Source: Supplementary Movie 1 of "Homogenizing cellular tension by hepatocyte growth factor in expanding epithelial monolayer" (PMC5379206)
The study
The authors grow confluent circular islands of Madin-Darby canine kidney (MDCK, strain II) epithelial cells, remove the mask that confines them, and compare islands with and without hepatocyte growth factor (HGF). They measure cell motion, traction on the substrate and tension within the layer.

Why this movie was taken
It is the untreated control (no HGF); a companion movie shows an HGF-treated island. Cells sit on a collagen I-coated polyacrylamide gel (6 kPa) and were patterned through a 700 µm hole in a PDMS mask, about 1,000 cells per island. Single panel, phase contrast, 5x objective, no fluorescent marker shown. Each frame is stitched from a 2 × 2 grid of overlapping images, so seams and black borders are stitching artefacts. One frame every 10 min; printed clock 0 to 710 min. The supplement says filming runs from 1 to 12 hours after mask removal, so how clock zero relates to mask removal is unsure. Scale bar 500 µm.

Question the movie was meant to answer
How do the area, the outline and the cells of an untreated island behave over about 12 hours once confinement is removed?

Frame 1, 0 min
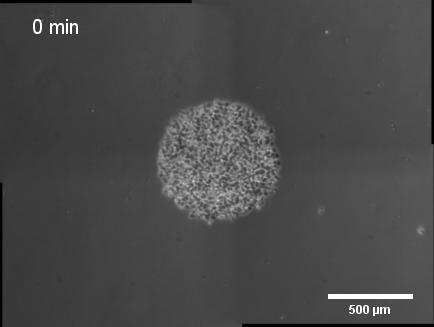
This island is a confluent sheet of MDCK kidney epithelial cells, joined by E-cadherin junctions that couple their actomyosin cortices and gripping the collagen-coated gel through integrin adhesions. In such sheets, cells at a new free edge typically polarise outward, extend lamellipodia and pull on the substrate. Followers extend cryptic lamellipodia beneath their neighbours, and junctions pass the tension inward. Myosin contraction and cell-cell adhesion oppose spreading, so the outcome depends on the balance between outward traction and cohesion. HGF, acting through the Met receptor, is known to shift MDCK cells toward motility and scattering; this untreated island shows what the sheet does without that added push.

At clock zero the sheet has barely left its mould: it is nearly circular and about 720 µm across, close to the 700 µm mask hole. At roughly 1,000 cells, that gives each about 400 µm². Phase contrast shows a dense, fine mottling right up to the margin, with no gaps and no obvious band of flattened, spread cells at the edge, so the cells look packed and fairly uniform. A few small bumps along the lower margin could be early protrusions or irregularities left by the mask; one frame cannot tell. The gel around it is essentially empty, so cells have free space in every direction.

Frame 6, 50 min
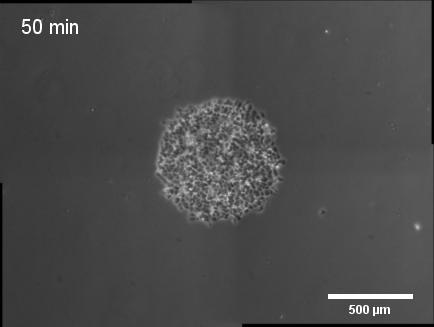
The edge cells are starting to act on their free boundary while the sheet stays together. Over 50 min the smooth moulded rim gives way to a scalloped one, as single cells or small groups push out by roughly a cell width or less, most clearly along the right, upper-right and lower margins. The left margin stays smoother. This is probably Rac-driven lamellipodial extension, beginning locally wherever cells gain grip on the collagen, while neighbouring stretches remain held by cortical tension.

Net gain is small: the island widens about 3%, to roughly 740 µm, or 6% in area. No cells detach and no gaps open, so junctions are holding. Movement is still an edge affair: the outermost 50 µm of the sheet moves outward at about 0.2 µm/min, the next 50 µm at about 0.1, and cells more than 200 µm inside show no net outward motion. Followers close to the rim are therefore already being drawn along or crawling, while the core has not responded. The coarsening interior mottling could reflect cells changing height and shape, but a focus drift would look similar.

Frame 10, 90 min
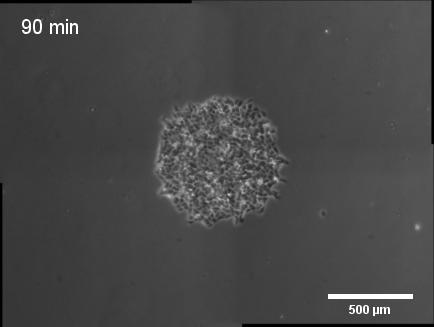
The edge is shifting from scattered probing to persistent outward growth at a few sites. The small bumps seen at 50 min on the right and lower margins have kept extending rather than retracting, and now form pointed, finger-like projections. The longest, on the right, gained about 20 µm in 40 min (roughly 0.5 µm/min). Another sharpens at the lower left, and the upper-left rim becomes jagged. This persistence suggests stable front-rear polarity in would-be leader cells, with Rac-driven protrusion reinforced by integrin adhesion.

Between projections the rim is concave, notably on the right and along the bottom, while the left margin stays nearly straight. Such arcs fit an edge held under tension, perhaps by actomyosin cables spanning neighbouring cells, but actin is not labelled here.

The sheet's body gains about 3% in diameter since 50 min (about 5% in area), and no gaps open, so cohesion still dominates. Followers are joining in from the outside inward: outward motion of roughly 0.15-0.2 µm/min now reaches cells 100-150 µm behind the rim, several rows deep, while the centre stays still. Front cells probably pull on and polarise the rows behind them through junctions.

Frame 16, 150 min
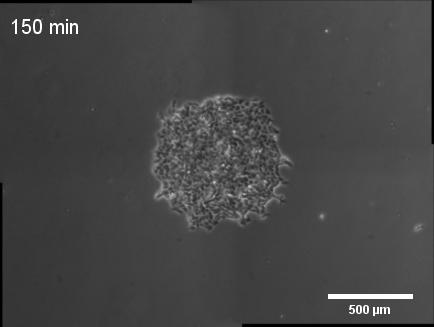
The edge cells keep advancing at the sites they have already established, and the rows behind them are now moving with them. The right-hand finger moves out another 30-35 µm in 60 min (about 0.5-0.6 µm/min) and its tip broadens into a hooked fan, as expected of a leader cell spreading a lamellipodium while still anchored to its neighbours. The lower-left finger gains a similar distance and the bottom lobe somewhat less, and the once-straight left margin becomes scalloped, so activation now reaches most of the perimeter. The concave rim beside the right finger hardly advances, which deepens the arcs and fits an edge held back by tension.

Outward motion has spread inward to about 200 µm behind the rim, where cells now travel at about 0.3 µm/min, as fast as the edge itself; only the central cells lag. Several rows behind the lower margin, cells also look elongated toward the edge. Followers are probably stretched and polarised through junctions and crawl with their own cryptic lamellipodia, though neither is resolved. Similar outward motion spreading back from the front is known in released MDCK sheets (PMC5990758). The area is up about 22% from the start, with no visible gaps or detached cells, so the sheet deforms as one cohesive unit.

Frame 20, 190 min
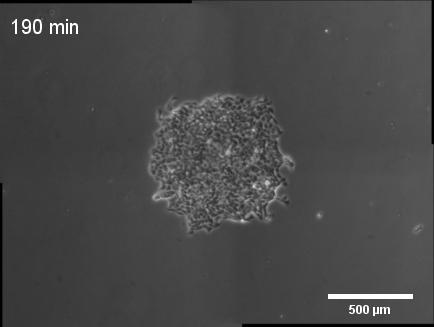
Nearly the whole sheet is now moving outward, while edge cells sort into projections that hold and ones that fail. Cells 200-250 µm behind the rim now travel outward at about 0.3 µm/min and the central ones have begun to move, so the pull that began at the edge has probably been relayed through junctions almost to the centre. The area has grown by about 32% since the start.

A short projection on the lower margin, right of the bottom lobe, loses its grip and is drawn back about 20 µm over roughly 30 min, leaving a taut, bright rim. Adhesions there probably gave way to tension along the edge, perhaps from an actomyosin cable, so protrusion is reversible. Meanwhile the bottom lobe advances 25-30 µm and the left margin 15-20 µm. The right and lower-left fingers gain only 10-15 µm; the right tip thickens, and the lower-left one shows a large, elongated outline, probably a spreading leader cell, though an enclosed gap could look similar.

The elongated texture behind the lower margin is finer again, so followers move together without keeping a visibly stretched shape. Two or three bright, rounded cells persist in the lower-right interior; they could be dividing or being extruded. No cell visibly detaches.

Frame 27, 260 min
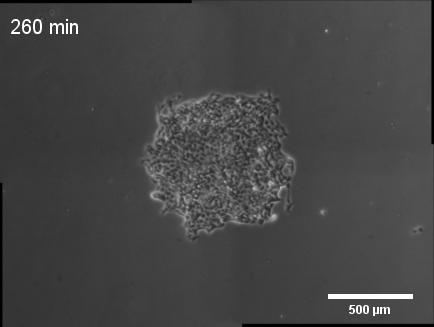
The sheet is at its most collective now: cells from the rim to near the centre move outward together at roughly 0.2-0.35 µm/min, the interior as fast as the edge or slightly faster. The area gains another 10% in 70 min, to about 1.45 times the start. Uniform outward flow from a central still point must spread or thin the middle cells unless they divide, which is not resolved.

The edge cells also spread along the rim. The hooked right-hand finger curls back over about 30 min until its outline looks closed against the margin. By 240-260 min a thin strand runs from there toward the projection below. Leader cells have probably touched neighbours and re-formed junctions, bridging a concave stretch; the oval outline inside could be an enclosed gap or a flattened cell.

Elsewhere the left margin, bottom lobe and upper-right corner gain roughly 30-40 µm (about 0.5 µm/min), while the smooth arc beside the lobe hardly moves. The lower-left outline shortens from its inner end, so a filling gap becomes plausible.

Two bright interior cells near the right drift about 20 µm toward that margin, matching the general flow. Their persistence makes simple mitotic rounding less likely. The cell brightening at the lower-right edge appears only at 260 min and could be dividing or loosening.

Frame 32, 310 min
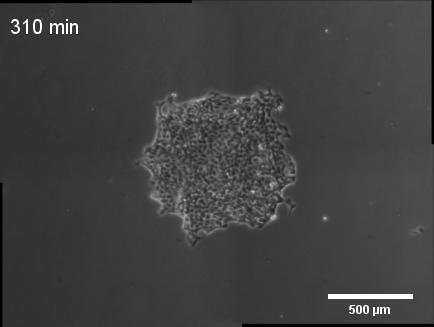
The edge cells' bridge beside the right-hand finger fails under load. The thin strand I saw at 260 min thins and parts between about 290 and 310 min, leaving an irregular cell or small group tethered to the lower projection, so the re-formed junctions I proposed there were weak or never fully made. Just above, the oval shrinks and the hooked finger merges into a rounded lobe, favouring an enclosed gap being filled by spreading cells. The lower-left oval also keeps shrinking, which supports the same reading.

The bottom lobe and left tip advance roughly 25-30 µm and narrow to points, with a taut concave rim beside each, as expected if leaders pull against a contractile edge. The smooth lower arc begins to scallop. The sheet still flows outward at 0.15-0.25 µm/min, but the innermost cells are slowing, and area grows only 4%, to about 1.5 times the start.

The lower-right edge cell becomes compact and rounded but shows no division over 50 min; prolonged mitosis or loosening remain possible. At the upper-right corner a cell probably rounds up. At the upper left, a bright body comes into view clear of the rim by 290 min and touches the corner's tip by 300-310, so it is more likely a loose cell settling than an edge cell rounding up.

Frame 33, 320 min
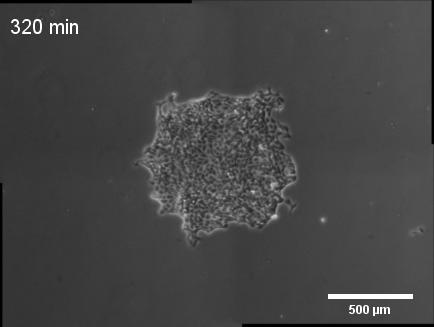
The island's outline changes little over these 10 min, as expected for an edge that moves only a few tenths of a micrometre per minute; area still rises by about 1%. The left tip and bottom lobe move by no more than a few micrometres to a cell width, and the concave rims beside them stay put. Behind them, followers in the outer 200 µm still move outward at roughly 0.2 µm/min, but the central cells have nearly stopped, so the shared outward motion is fading from the centre first.

The clearest activity is in single edge cells. The cell or small group left by the broken bridge at the lower right pulls in some of its thin, downward-pointing processes and becomes more compact, yet stays tethered, so its remaining junctions are still bearing load. This is probably retraction of tails or protrusions that lost their adhesions.

The bright cell at the upper-right corner dims, consistent with re-spreading after brief rounding; no daughter pair can be resolved. The upper-left one now looks continuous with the tip of a stalk of the sheet. Since it arrived from outside the rim, this is probably a loose cell making contact and beginning to spread. The compact lower-right cell remains bright and undivided.

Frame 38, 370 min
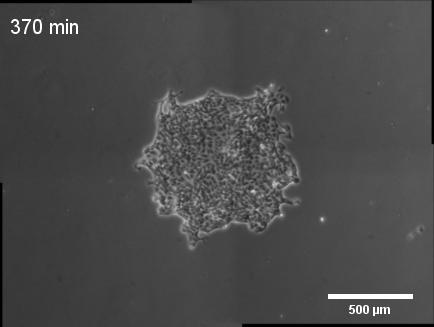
The edge cells keep gaining ground unevenly while the interior comes to rest. Area grows about 5% in 50 min, to 1.6 times the start, carried by a few projections; the top arcs and several concave rims hardly move. Cells in the outer 150-200 µm still travel outward at 0.1-0.2 µm/min, but the centre shows no net outward motion, so the sheet no longer moves as one.

On the lower right, the tethered cell or group stops shrinking. Its bent outer part straightens and re-extends about 25 µm outward, still attached, so my picture of a retracting remnant was temporary. It has probably rebuilt lamellipodial adhesions and regained outward polarity. Just above it, the rounded lobe sharpens to a point, leaving a taut notch between the two, as expected if leaders pull against a contractile rim.

The bottom lobe gains nearly 30 µm, so its leaders have not stalled; the left tip gains only about 10 µm and blunts.

The compact lower-right cell dims between about 330 and 350 min and leaves only a small bright spot, which favours re-flattening over detachment; no daughters are resolved. The upper-left bright cell on its stalk likewise merges into a pointed corner with a thin side process, beside a persistent oval that could be a gap or a flattened cell.

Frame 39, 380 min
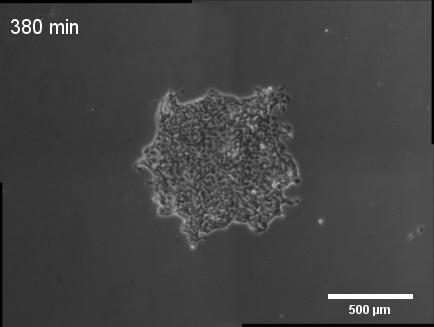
The edge shows no net advance over these 10 min, the only such interval around now, but at recent speeds it would have moved just 1-2 µm, so this is no evidence of a halt. The concave rims, left tip and main outline stay within a few micrometres of their 370 min positions while individual cells change shape.

The clearest change is in the small hooked projection on the upper right margin. Its curved end reorganises into a straighter spur with a bright tip, above a more sharply defined notch. The cells there have probably shifted their adhesions and come under tension along the spur, although it gains little length. The cell at the end of the bottom lobe also becomes more compact and bright without being drawn back, consistent with its front losing spread contact. Its attachment to the sheet remains.

At the upper-left corner, the far end of the thin side process loses its visible link and is left as a small dark patch just off the tip. A tail or lamella has probably broken or become too thin to see.

The tethered lower-right group keeps its reach but its end looks slimmer, so its recent re-extension has paused. A bright cell near the upper-right corner appears slightly farther inward, though a neighbour brightening could look similar.

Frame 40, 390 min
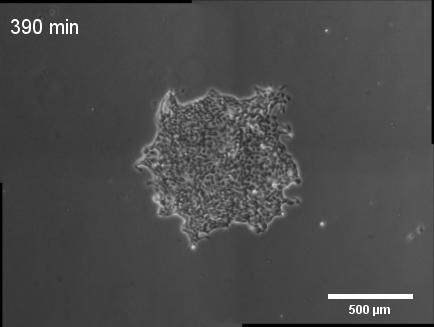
The island's outline looks unchanged at the left tip, concave rims and main projections, yet area rises nearly 2%, so small local advances continue; 10 min is too short to call the edge stalled. Forces are not visible here, so a balance of traction and tension is only a guess.

Single cells are still changing their contact with the gel. The cell at the end of the bottom lobe stays compact and bright, now for a second frame, yet the lobe is not drawn back. Its front has probably lost spread area while enough adhesion and junctional contact remains to bear the load. An edge cell on the lower left margin brightens, which could be early rounding or loosening, while the bright cell at the upper-right corner dims, consistent with re-flattening. No division or detachment from the main sheet is visible; the small patch off the upper-left tip stays where it was left.

The spur on the upper right and the tethered lower-right group keep their reach, so both remain anchored. Over the surrounding hour, cells in the outer 150 µm drift outward at about 0.1 µm/min while the centre moves without a shared direction, so the inner sheet is no longer feeding the advance.

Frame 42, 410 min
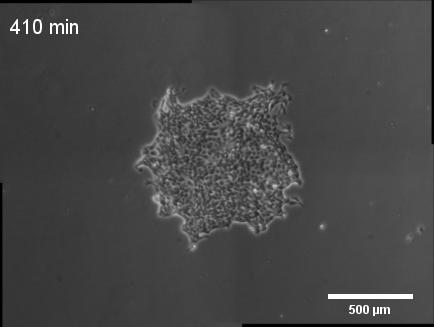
Cells at several projections renew their grip while the sheet keeps spreading slowly, about 2% in area over 20 min. The clearest gain is at the upper-right corner, where a pointed protrusion reaches roughly 20-25 µm farther out between 390 and 410 min. Such a quick gain suggests one or a few cells extending lamellipodia rather than the whole corner advancing. The left tip, bottom lobe and concave rims shift little.

On the spur below that corner, the bright tip dims and broadens into a crossbar parallel to the margin, consistent with cells spreading sideways on the collagen. The compact cell on the bottom lobe stays bright at 400 min, then dims and loses its round outline by 410, which probably means it is re-spreading; a slight focus change could contribute. No daughters are resolved. The tethered lower-right group tapers to a finer point but remains attached, and no cell newly detaches.

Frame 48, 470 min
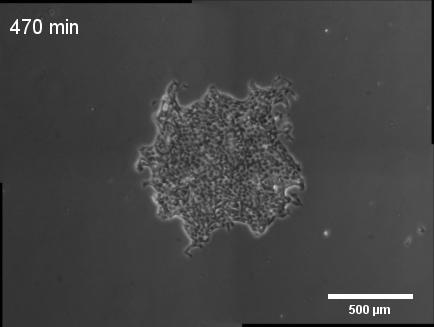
Leader cells at the corners carry most of the continuing advance, while much of the rim between them holds. The compact cell at the end of the bottom lobe loses its brightness and the lobe grows into a thin, hooked tip roughly 30-40 µm farther out, which supports re-spreading rather than detachment. The upper-left corner gains about 35 µm and the upper-right about 30 µm, while the left tip mainly curls and broadens. Area rises about 5% in the hour, the same slow pace as before, and the island becomes more angular.

Behind the leaders the shared outward motion has died away. Only the outermost 50-100 µm still drifts outward, at about 0.1 µm/min; deeper cells keep moving but show no net outward direction. Corner growth therefore probably draws on local edge cells rather than on a pull through the whole sheet.

Around the upper-right spur, a pale rounded outline appears, probably a flattened cell or a gap being enclosed. At the corner above, the end of one thin process curls up beside the rim. The lower-right notch narrows as the lobe above bends toward the tethered group, perhaps beginning another bridge. Small protrusions also appear on the restrained lower arc. No cell clearly detaches.

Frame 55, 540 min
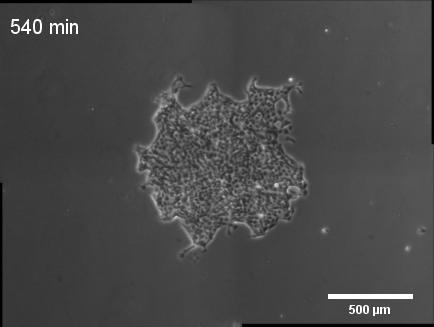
The edge cells are now joining neighbouring projections laterally. The lobe and the tethered group at the lower right meet between about 500 and 520 min, enclosing an oval patch that still has an intact outer wall at 540. Unlike the strand that parted near 290-310 min, this contact holds, probably because the fronts meet broadly and form E-cadherin junctions that can bear load. A second oval, roughly 70 µm long, becomes enclosed below the upper-right corner, where a thin arm of cells grows around a notch. Both look like cell-free gaps, though flattened cells are possible.

At the upper-right corner, cohesion fails on a small scale. The curled end of a thin process there turns compact and bright at 480 min and sits clear of the rim by 490-500, probably a leader cell whose junctions or tail gave way. The far end of the hook on the bottom lobe is likewise left as a separate faint patch by 520.

Area grows about 5% in 70 min. The upper-left tip reaches about 35 µm farther and keeps a hooked side branch, while the bottom lobe splits into thin processes with modest gain, and the long rims stay concave and apparently taut. Cells behind the outer 100 µm show no net outward motion.

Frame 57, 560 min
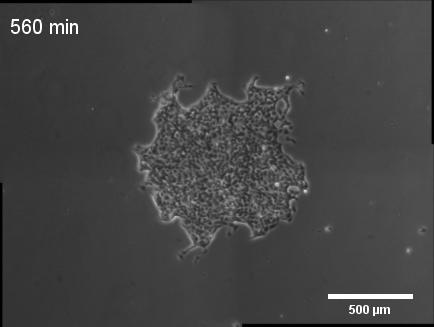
The edge moves little over 20 min, with area up about 1%; the corners, concave rims and bottom lobe shift by only a few micrometres, close to what slow spreading predicts. The lower-right bridge still closes off its oval, which strengthens the case for load-bearing junctions there. The oval it encloses now has a less distinct lower border, perhaps because cells are creeping in from that side. The oval below the upper-right corner narrows slightly and becomes more angular. This is consistent with a gap pulled from several points and slowly closing, but the change is small.

At the outer end of the bridge, on the tip of the upper lobe, a compact bright cell appears at 550 and persists at 560, probably rounding for division or losing spread contact. The bright body near the upper-right corner moves about 20 µm and sits clear of the rim, as expected of a cell already shed from that corner and now loosely attached or floating.

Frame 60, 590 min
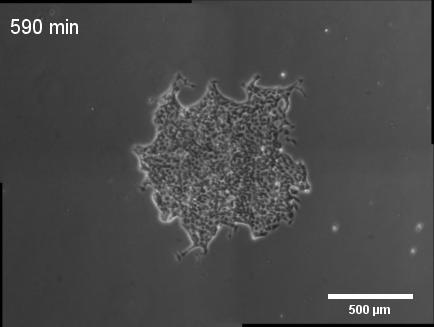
The edge cells are closing the spaces they enclosed, while the sheet continues to spread slowly, about 2% in area over 30 min. The oval below the upper-right corner narrows mainly after 570 min, as its outer wall moves toward the sheet. The lower-right oval also shrinks and loses its clear outline as a dark cell body fills it. Both changes favour cell-free gaps over flattened cells; crawling lamellipodia, a contractile rim or both could be drawing them shut, and both mechanisms are known in epithelial gaps (PMC4510701).

Leaders also rearrange without much net spreading. The bottom lobe's left process reaches roughly 15-20 µm farther, while the faint patch beside it fades and the neighbouring corner sharpens, so grip is probably concentrating at fewer sites. The bright cell on the lower-right lobe tip moves slightly outward and looks elongated by 590, which fits partial re-spreading; division is not resolved. Beneath it, the lobe's tip and the lower group now stand apart, so their contact lies farther in.

The bright body shed near the upper-right corner moves another 30 µm or so clear of the rim.

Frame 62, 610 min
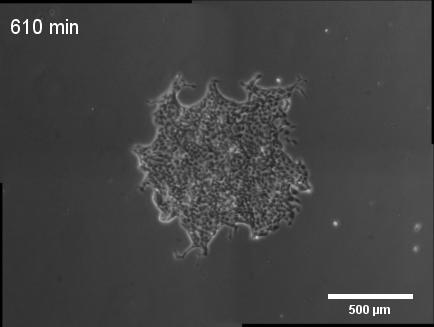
The edge cells advance little: the long concave rims and main corners barely move in 20 min, while single cells keep remodelling their contacts. On the outer flank of the upper-left corner, a faint side process sharpens into a thin spike roughly 15-25 µm longer, probably a lamellipodial front gaining grip. The bottom lobe's left process slims and its end spreads sideways, as though adhesions are shifting more than advancing.

The oval below the upper-right corner shrinks again, supporting continued gap closure, though its mechanism remains unresolved. A compact bright cell at the right-hand notch dims by 600 and is lost by 610, consistent with re-flattening; no daughters are resolved. The bright cell on the lower-right lobe tip also dims and draws into a point over an open notch, strengthening the re-spreading reading. Several central cells brighten, too indistinctly to call division or extrusion.

The loose bright body now moves about 40 µm back toward the rim. Such back-and-forth motion fits drift of a poorly attached cell rather than crawling away.

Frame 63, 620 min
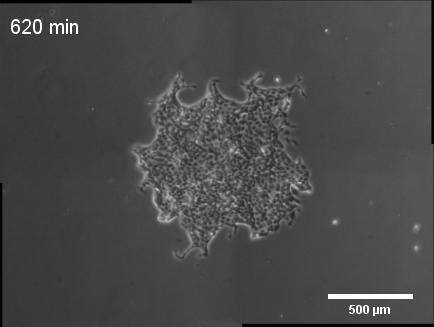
The edge cells show little displacement: the concave rims, left tip and main corners stay within a few micrometres over these 10 min, with area up by at most 1-2%. Small changes are confined to the leaders' grip. At the upper-right corner, the cluster of fine processes resolves into a simpler fork, as one outer branch fades and another, pointing back down along the margin, stands out. The cells there are probably dropping some adhesions and keeping others for now.

The cell at the tip of the lower-right lobe now has a blunter, broader front than the point seen at 610, consistent with continued re-spreading. An open notch lies beneath it, while farther in the lobe and the lower group remain continuous where their gap filled. The oval below the upper-right corner is narrow but still present, so closure has not finished. In the interior, a small bright spot appears in the upper-left part of the sheet and other bright patches persist; without resolved daughters or a cell leaving the layer, neither division nor extrusion can be called.

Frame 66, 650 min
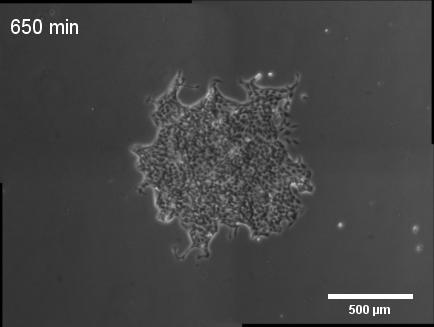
A leader cell or fragment breaks from the sheet, the clearest loss of cohesion so far. At the upper-right corner, the downward-pointing branch that stood out at 620 min loses its link by about 630, is plainly separate by 640 and rounds up clear of the margin by 650, leaving one tapered spike. Its contact with neighbours probably failed before its own adhesions let go. On the outer flank of the upper-left corner the thin spike also fades at its base, leaving its end isolated by about 650, and a bright cell on the lower margin bulges out of the rim. Loss of grip or junctions is therefore not confined to one corner.

On the neighbouring projection along the top, the tip becomes compact and bright from 630, probably rounding as it loses spread contact; no division is resolved. The loose bright body drifts about 50 µm toward it, so the two should not be confused. Cells at the next peak along the top also brighten, perhaps crowding or thickening.

One bright interior spot shifts about 70 µm in the first 10 min, too fast for coupled crawling; if it is one cell, it is probably loose on top of the layer. The long rims barely move.

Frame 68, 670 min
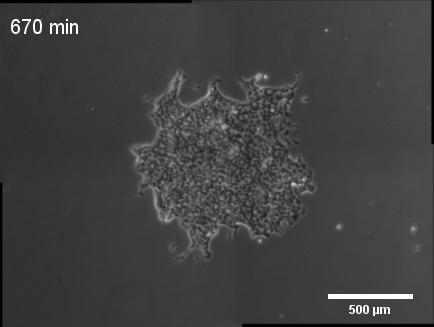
More connections at the margin give way, so individual edge cells are still losing cohesion while the sheet as a whole holds. On the inner side of the upper-left corner, the thin side branch thins to a thread by 650, parts where it joins the corner by 660 and leaves a small separate remnant by 670. Its junctions, or the tail linking it to the corner, probably failed before its grip on the gel. On that corner's outer flank, the end of the earlier spike also stays apart from the rim. On the lower margin, the bulging bright cell comes clear of the rim by 670 as a compact sphere, probably shed or extruded from the edge. The cell shed from the upper-right corner stays clear too.

The bright cell on the adjacent top projection now looks ring-like, which fits rounding, though focus could contribute, and no daughters are resolved. The loose body drifts about 30 µm closer to it. Cells at the next peak dim again, which fits re-flattening.

The fast interior spot keeps moving, about 80 µm per 10 min in one direction, past bright neighbours that stay put. This strengthens the case for a loose cell or debris above the layer. Total area is almost unchanged in these 20 min.

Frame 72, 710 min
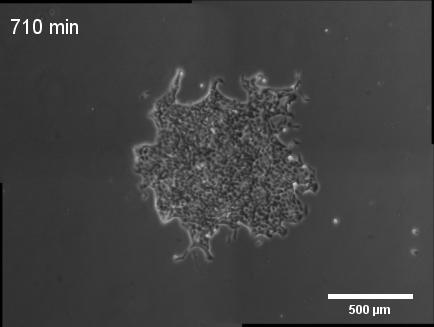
Parts of the margin recoil as adhesions fail there, while others still advance, so the island grows another 2-3% in area. The left tip's spike withdraws by about 10 µm, mostly by 690 min, leaving a blunt, bright front. Between the right-hand processes the rim recedes by up to roughly 50 µm into smoother concave arcs and leaves slender cells protruding, as expected if contraction pulls back weakly held edges. The upper-left projection thins at its base. The bottom lobe's left process gains no length; its branched end draws in and turns compact, while the right-hand lobe and lower-right margin move out by 20-40 µm.

The remnant shed inside the upper-left corner rounds up and shifts toward the next peak, and the cell shed from the lower margin dims and flattens beside the rim. The top ring-like cell dims and flattens, which favours re-spreading. Bright cells appear on the right margin and in its upper notch, probably rounding or loosening; no daughters are resolved.

By the end, the island is about 1.1 mm wide and high, about 1.3 mm between its farthest tips, and covers nearly twice its starting area. The untreated sheet has roughened and shed several edge cells or fragments, but has not scattered.

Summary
MDCK cells form a cohesive sheet. Known biology is that edge cells pull outward through lamellipodia and integrin adhesions, while E-cadherin junctions and actomyosin tension hold them back. Here the nearly circular, 720 µm island roughened by 50 min, and a few sites became persistent projections by 90-150 min. These probably contain leader cells, which advanced about 0.5-0.6 µm/min at their fastest. Followers joined from the outside inward: outward motion started in the outer 50-100 µm and spread toward the centre at about 2 µm/min, so that by 180-260 min nearly the whole sheet moved outward together at about 0.3 µm/min. This shared motion then faded, first at the centre, and after about 420 min cells behind the outer 100 µm had little or no net outward motion while corners lengthened between concave, apparently taut rims. Contacts were dynamic: one lateral bridge parted at 290-310 min, while another formed at 500-520, its enclosed gap filling by about 600-620. A cell at the upper-right corner came loose at 480-500, and several more cells or fragments at 630-670; parts of the margin recoiled by 710. The interior stayed confluent. Forces and molecules were inferred, not seen.

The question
The movie answers most of it. Area rises throughout, to about 1.45 times the start at 260 min, 1.6 at 390 and nearly 2.0 at 710. Growth is fastest around 90-260 min (roughly 11-12% of the starting area per hour) and slows to about 5-8% per hour, with no sustained stall. The circle becomes an irregular star, about 1.1 mm wide and 1.3 mm between its farthest tips. Cells stay overwhelmingly together, and followers do migrate collectively, mainly during the first five to six hours. Division and extrusion are not resolved. In the companion movie the HGF-treated island spreads to about 2.6 times its start, with a faster early edge and a similar inward spread of motion, but one island each cannot establish the HGF effect, typical variability, traction or tension.

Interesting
1. Outward motion travels inward through the sheet and later fades from the centre. Backward-travelling waves are known in released MDCK sheets (PMC5990758) and in wound assays with and without HGF (PMC4109844). Confidence is high for the motion, low for the mechanism. Combine traction maps with an ERK or Rac reporter, and block lamellipodia or E-cadherin.

2. The top projections sit roughly 200-250 µm apart, and several occupy similar sites from 260 to 710 min. Leader selection may have a spacing set by tension or inhibition between leaders. Confidence is low, with one island. Measure spacing across many islands, then inhibit myosin or laser-ablate leaders.

3. Some concave rims along the top end only 10-40 µm beyond the original boundary. At least one first advanced about 55 µm by 260 min and then receded about 40 µm, so a surface barrier at the mask edge does not readily explain it; recoil under edge tension is more likely. Confidence is good on position, low on cause. Image actin and collagen, cut the rim and measure recoil.

4. Several edge cells turned compact and bright, then dimmed without resolved daughters, for example at the bottom lobe (380-410 min). This may be adhesion loss and re-spreading rather than mitosis. Confidence is moderate that brightness changed, low on cause. Test with histone and paxillin reporters at higher magnification.

